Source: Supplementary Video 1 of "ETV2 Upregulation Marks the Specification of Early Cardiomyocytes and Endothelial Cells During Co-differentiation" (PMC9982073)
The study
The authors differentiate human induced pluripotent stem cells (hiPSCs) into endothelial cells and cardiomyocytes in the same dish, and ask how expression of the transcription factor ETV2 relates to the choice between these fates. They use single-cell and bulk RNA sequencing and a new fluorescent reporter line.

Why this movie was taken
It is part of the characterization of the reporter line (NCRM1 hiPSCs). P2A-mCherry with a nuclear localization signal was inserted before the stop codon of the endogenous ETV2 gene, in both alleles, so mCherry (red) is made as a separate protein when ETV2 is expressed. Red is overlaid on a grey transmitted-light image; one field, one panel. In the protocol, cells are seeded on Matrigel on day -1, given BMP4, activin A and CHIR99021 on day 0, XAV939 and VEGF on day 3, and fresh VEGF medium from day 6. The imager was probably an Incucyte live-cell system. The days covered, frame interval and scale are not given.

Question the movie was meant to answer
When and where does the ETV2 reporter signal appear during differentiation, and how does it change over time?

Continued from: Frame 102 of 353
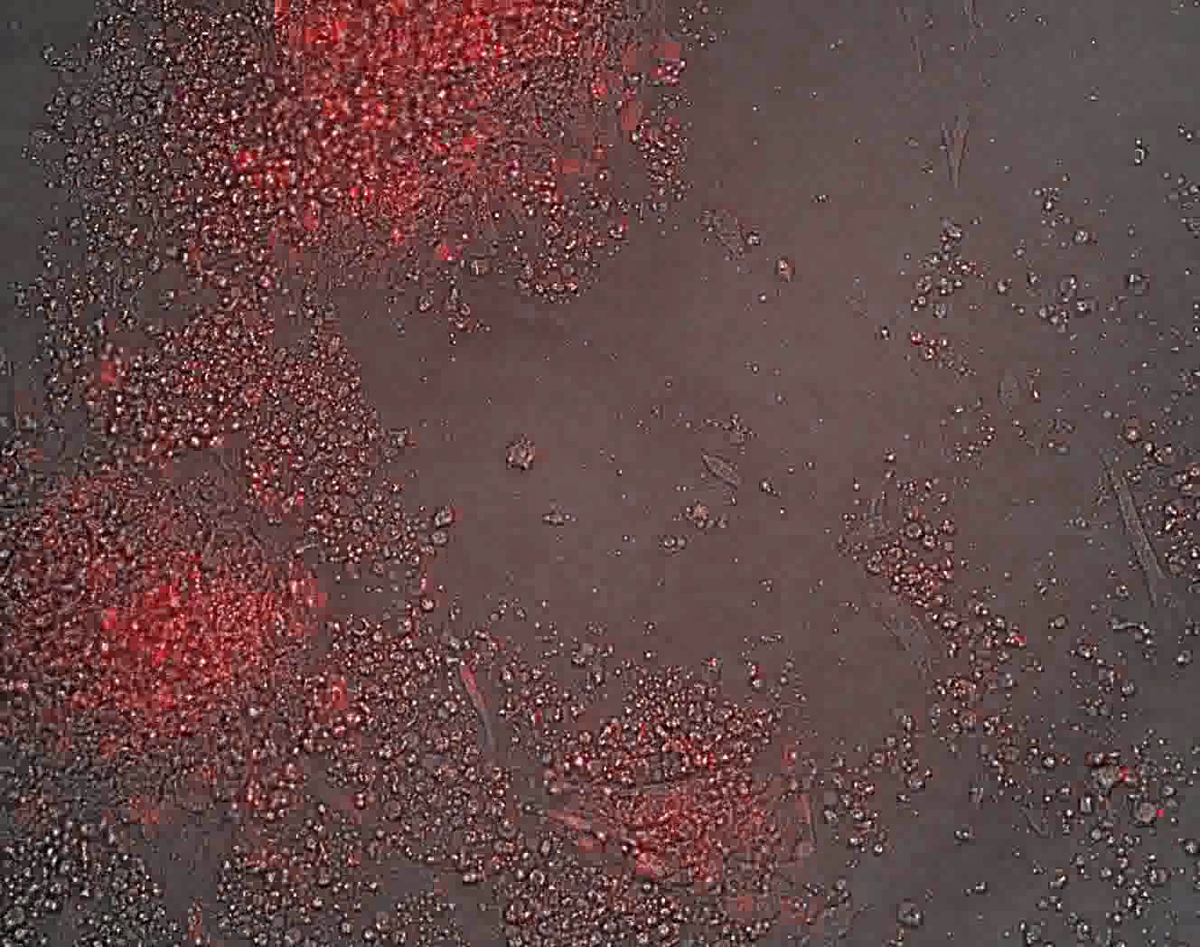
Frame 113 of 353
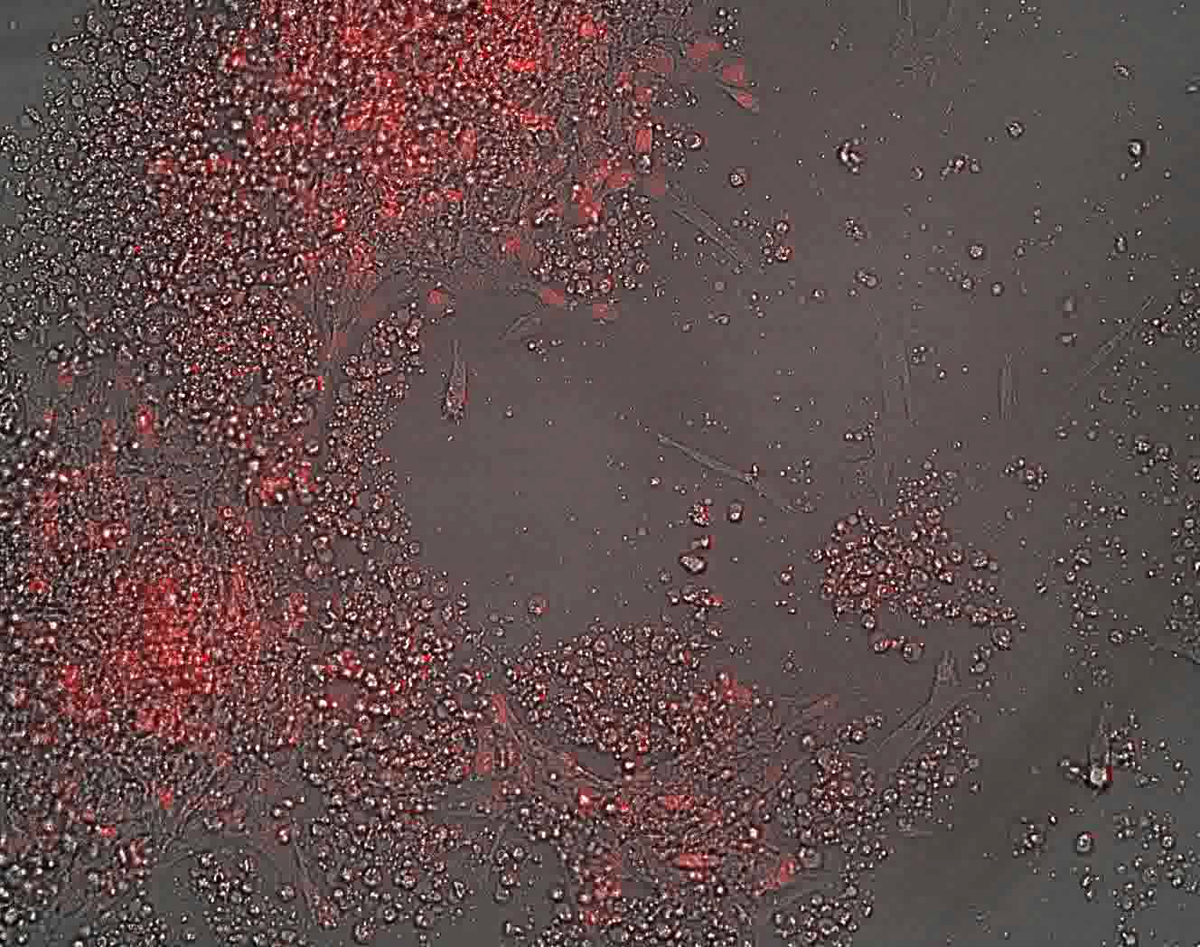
ETV2 is now very likely on in a subset of cells, and those cells are moving out with the spreading sheets. Along the right and lower margins of the upper sheet, mCherry has resolved into separate compact patches, roughly one per thin cell, and a few positive cells have advanced past the edge onto open Matrigel. These patches stay distinct although the haze over cell-free areas has dropped, so neither tissue thickness nor background explains them. That strengthens the earlier "probable" onset, although compression still blurs whether each patch is a nucleus.

Activation is heterogeneous: neighbouring flat cells and most isolated spindles remain negative or nearly so. Local signalling or progenitor state may set who responds. The left mass looks dimmer and patchier, probably from the lower haze and continued thinning, so it does not show ETV2 switching off.

The lower-right island keeps dispersing into elongated cells, some positive. The loose round bodies shift and regroup, probably carried by fluid or pushed by the cells beneath.

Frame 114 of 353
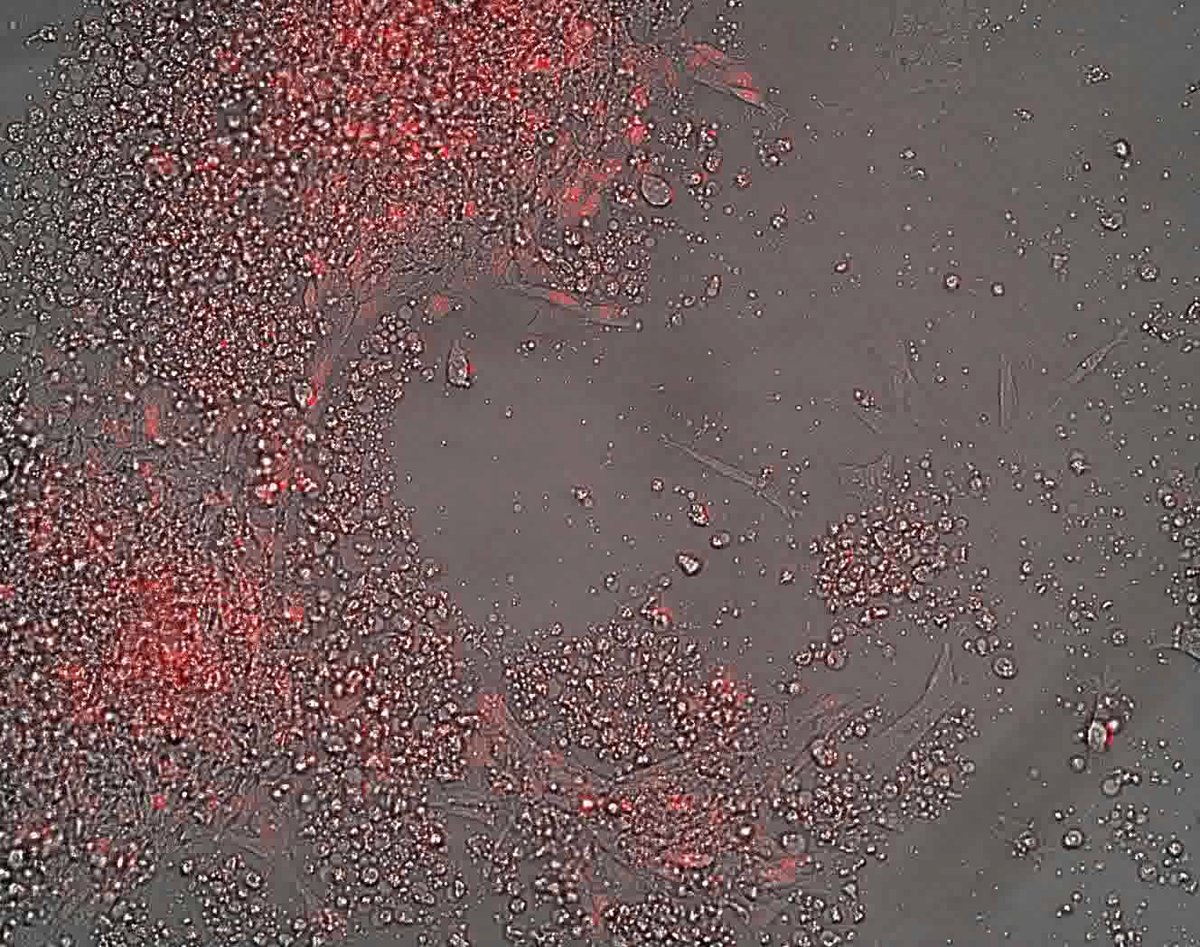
ETV2-positive cells are mostly holding their places along the sheet margins over this single step, while thin cells change shape around them. At the upper sheet's lower edge, the mCherry patches now clearly lie within the bodies of thin, elongated cells, leaving much of their processes nearly negative. This is what a nuclear reporter should look like and modestly strengthens the case for true ETV2 expression, though compression still blurs the nuclear outline. Signal in the thick sheets has not changed beyond frame-to-frame flicker.

The tailed cell in the clearing has pulled its body toward the sheet and shortened into a compact form, probably by actomyosin contraction against an attached leading process. Its mCherry-channel signal sits on one side, as on the refractile debris, so I would not count it as ETV2-positive. Loose round bodies have been redistributed across open Matrigel while several anchored spindles stayed put, which favours fluid motion over crawling.

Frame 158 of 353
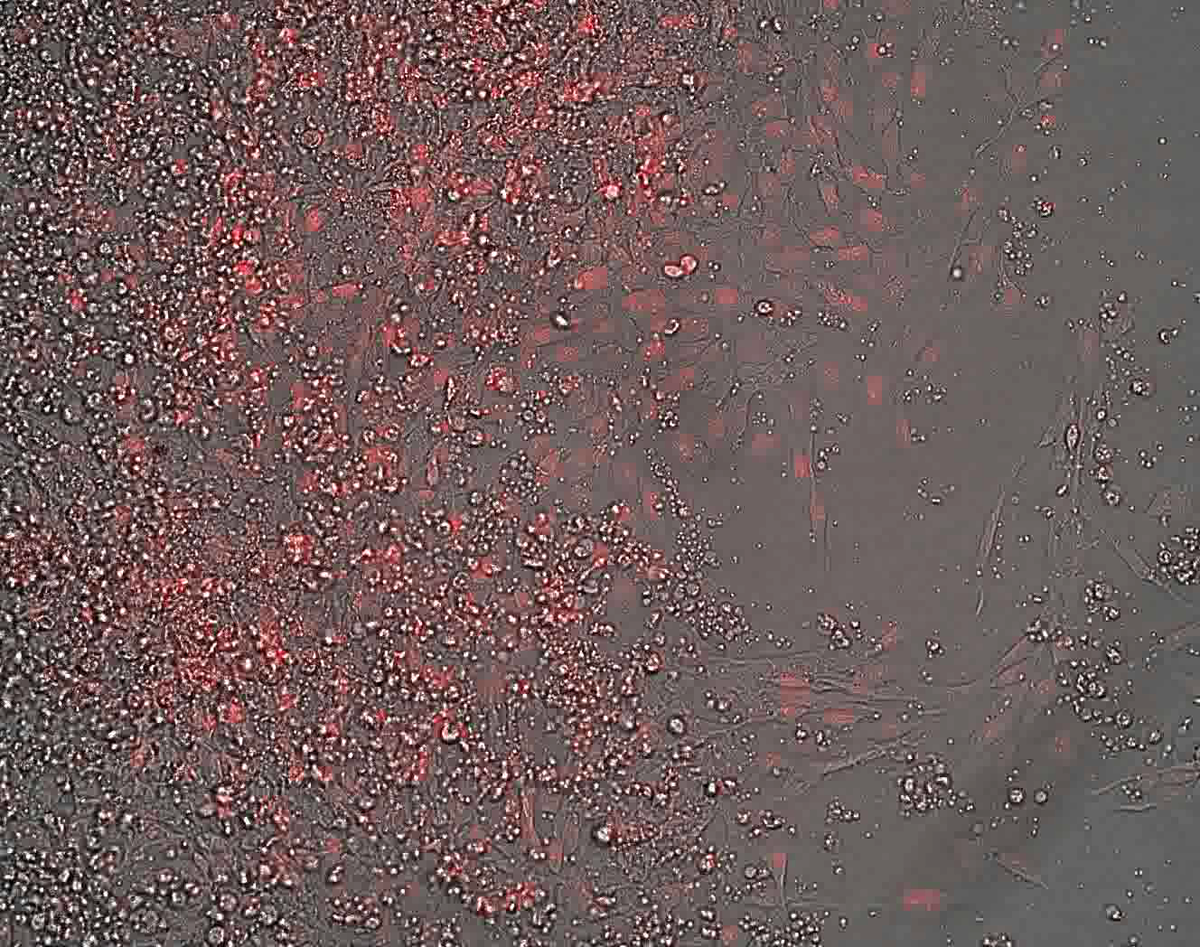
ETV2 expression is now evident across a broad, migrating population. The upper sheet thinned and advanced steadily over the clearing, first from its lower edge and later across the open Matrigel to its right. Its leading cells are thin, elongated and loosely spaced, and many carry one compact mCherry patch with nearly negative processes, as expected for a nuclear reporter. With little overlying tissue there, thickness cannot explain this signal, so I now take ETV2 activation as established, although compression still blurs the nuclei.

The loose advance fits mesenchymal-like mesodermal progenitors. Positive cells probably migrated in, but new activation and division may also have added to them. Expression remains uneven: several spindles ahead of the front stay nearly negative, and the lower strand of aligned cells is mixed.

The two bright centres have become dispersed speckles as the tissue thinned. This probably reflects cells spreading out more than ETV2 shutting off, especially since stable mCherry would hide an early decline.

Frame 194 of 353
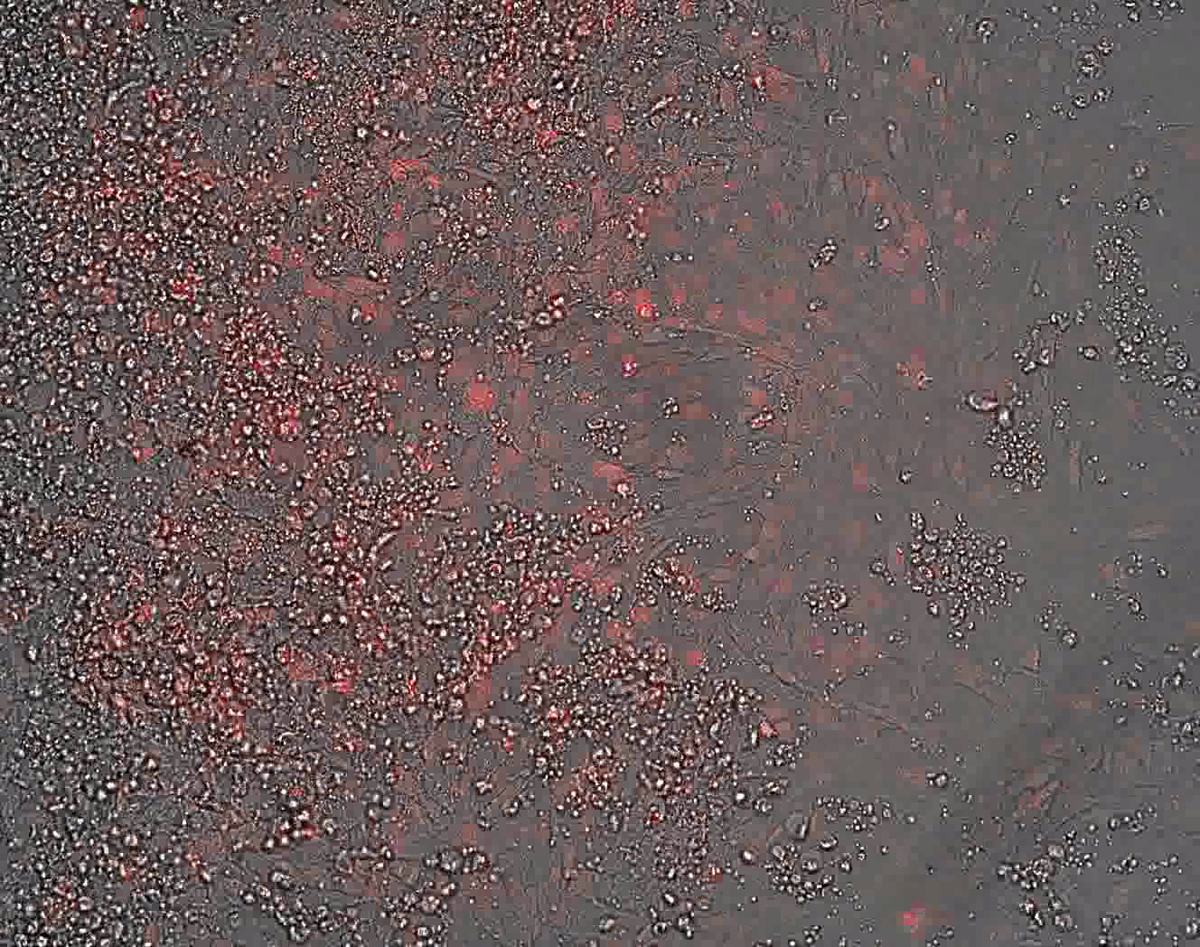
The ETV2-positive population has kept spreading and is turning the clearing into a nearly continuous layer of thin, elongated cells. The upper sheet advanced steadily until it met the cells below. Where they crowd together, cells now align in curved bundles around the middle of the former gap. Contact guidance between elongated neighbours probably produces this whorl, as in other dense spindle-cell cultures; it does not by itself identify endothelium. Loose round bodies have cleared from part of the new layer and gathered into clusters, probably carried by fluid or pushed by cells beneath.

ETV2 reporter holds roughly steady across this layer. Compact mCherry patches in the thin cells keep about the same number and contrast through most of the interval, so the wave has reached a plateau in the cells in view. The fainter look near the end came within two frames (184-186), dimming thick tissue, round bodies and an isolated positive cell near the lower edge together, by roughly a quarter overall. Living and dead material would not lose mCherry in step, so this is a change in imaging or display, not ETV2 waning. Expression remains uneven between neighbours, with scattered bright cells among fainter ones.

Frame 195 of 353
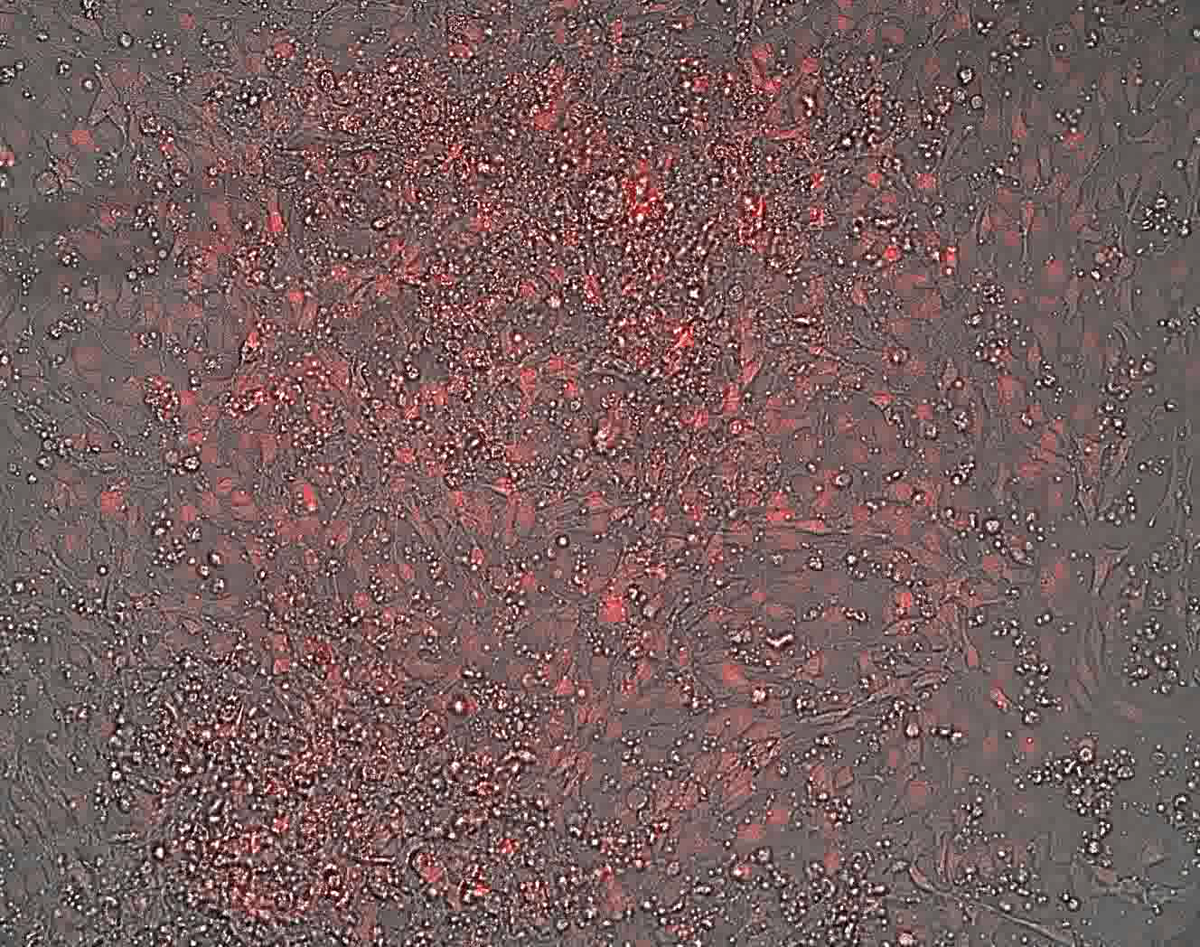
This step is a jump of the viewed field, not of the tissue. The same layer has been displaced by about a fifth of the field's height and a tenth of its width, so the crowded tissue and the whorl of aligned cells now lie lower and further right, new tissue has entered above and to the left, and the isolated ETV2-positive cell has passed out below. Many individual mCherry patches still match cell for cell after allowing for this shift, so any gap in time was probably short. The plate was probably taken out, perhaps for a medium change: the loose round bodies have thinned over the left-hand tissue and been redistributed, as washing would do, while attached cells kept their places. Cell outlines are also sharper, probably from refocusing, so thin spindle cells show in areas that had looked open.

ETV2 expression is widespread but heterogeneous, with many spindle cells carrying compact patches among nearly negative neighbours. The matched tissue looks about 40-50% brighter at once, over cells and debris alike. This returns it to about the level before the dimming at frames 184-186, so it is an imaging change, not re-activation, and it argues that the cells had not lost their reporter.

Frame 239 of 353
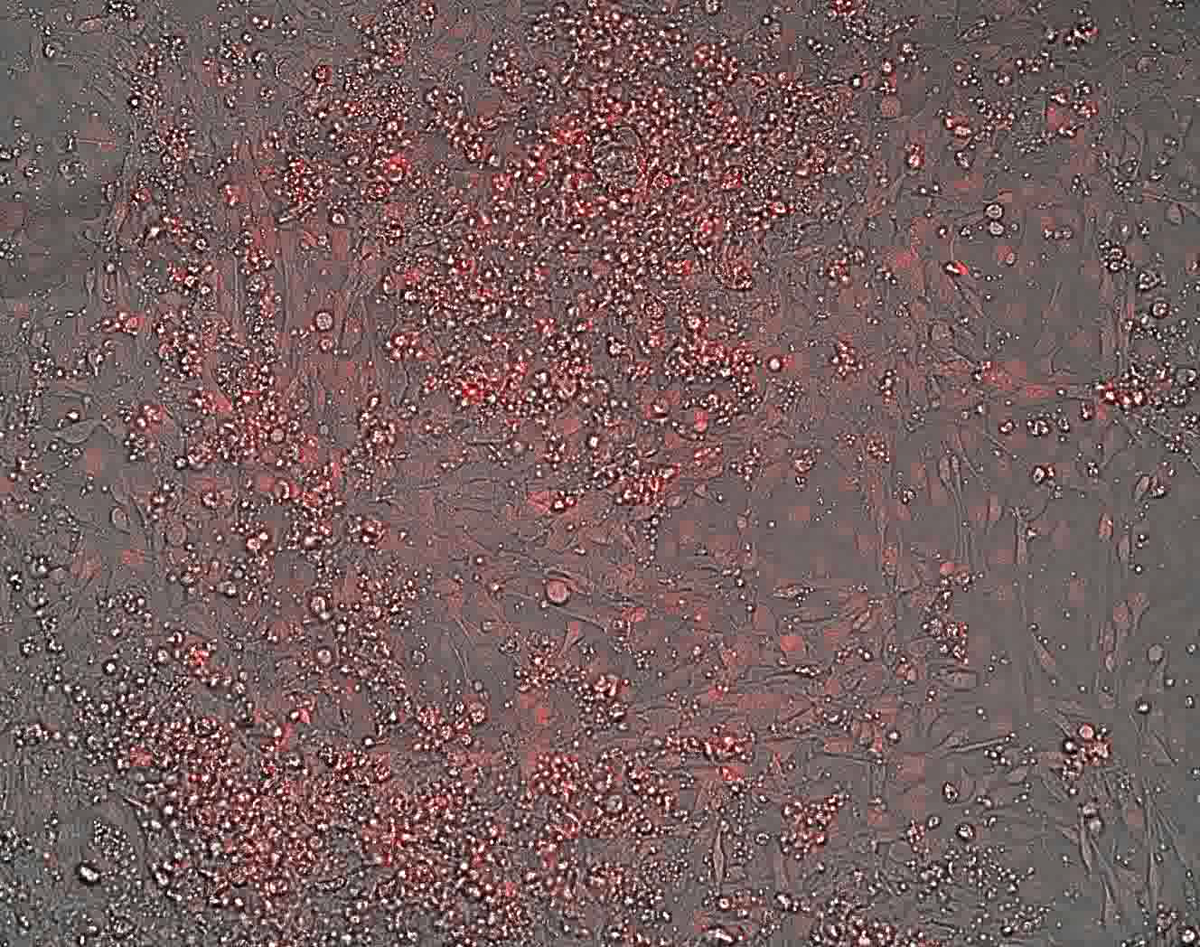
ETV2 reporter is beginning to wane across this layer. The adherent cells carry many compact mCherry patches that hold steady until about frame 224; patch contrast in the thin cells then starts to fall, by about a fifth overall by the end of the interval. Most spread cells are therefore dimmer but still visibly positive. In other human pluripotent cultures ETV2 transcript peaks around day 5 and is transient (PMC4318149), so a decline is expected; because mCherry is stable, transcription probably fell earlier, with division and turnover thinning the protein. Death of positive cells could also contribute.

Signal over the clustered round bodies brightens suddenly at frame 225, as the whole field does, so that rise is an imaging change. It then stays level while the thin cells dim, so their loss is not simple display dimming. The clump signal follows refractile bodies and probably reflects autofluorescence or mCherry in dead cells.

The cells remain attached and align into bundles, upright along the left and sideways in the cleared centre, probably by contact guidance. Round bodies gather into larger clumps, perhaps with newly shed cells. In mature endothelium ERG and FLI1 maintain endothelial identity (PMC6291168); no marker here shows which fate these cells took.

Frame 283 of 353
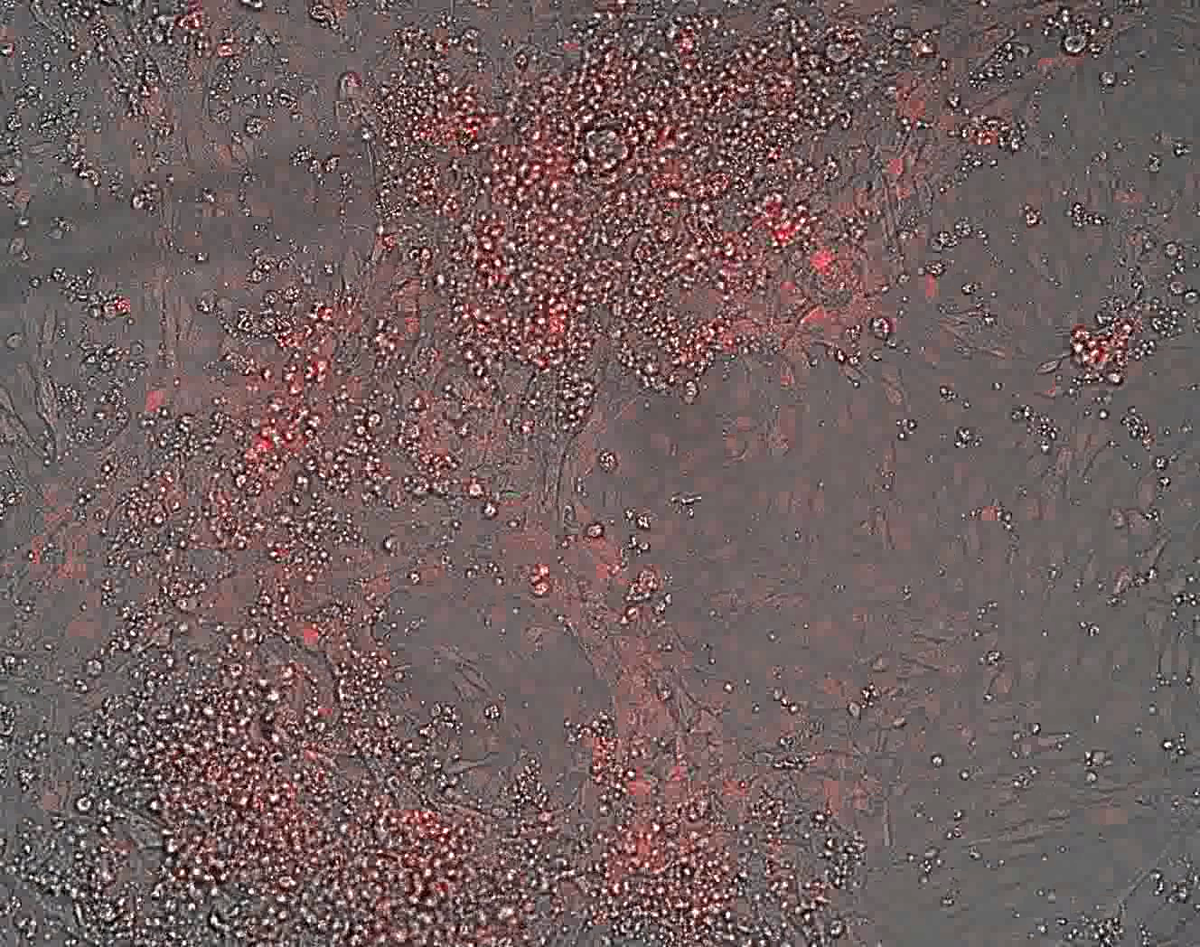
The living layer is reorganizing into denser strands separated by thin areas. Elongated cells gather gradually into a band linking the upper and lower masses, while the region to its right loses its crowded look. Cells pulling on one another and on the Matrigel probably drive this, with alignment reinforcing the band. It resembles early endothelial cord formation, but contracting mesenchymal cells could do the same. Faint cell outlines and weak patches remain between strands, so those areas are probably covered by very flat cells rather than bare. Round bodies collect over the masses, perhaps carried inward as the cells beneath contract.

ETV2 reporter keeps waning in the flat cells: patch contrast drops by a further 40% or so, while signal over the round bodies changes little overall. A field-wide dimming at frame 257 is an imaging change, but the decline runs smoothly before and after it. mCherry is also becoming spatially restricted: it persists in the linking band and beside the upper mass. Positive cells may be sorting together or retaining reporter longer, though overlap in the band also adds signal.

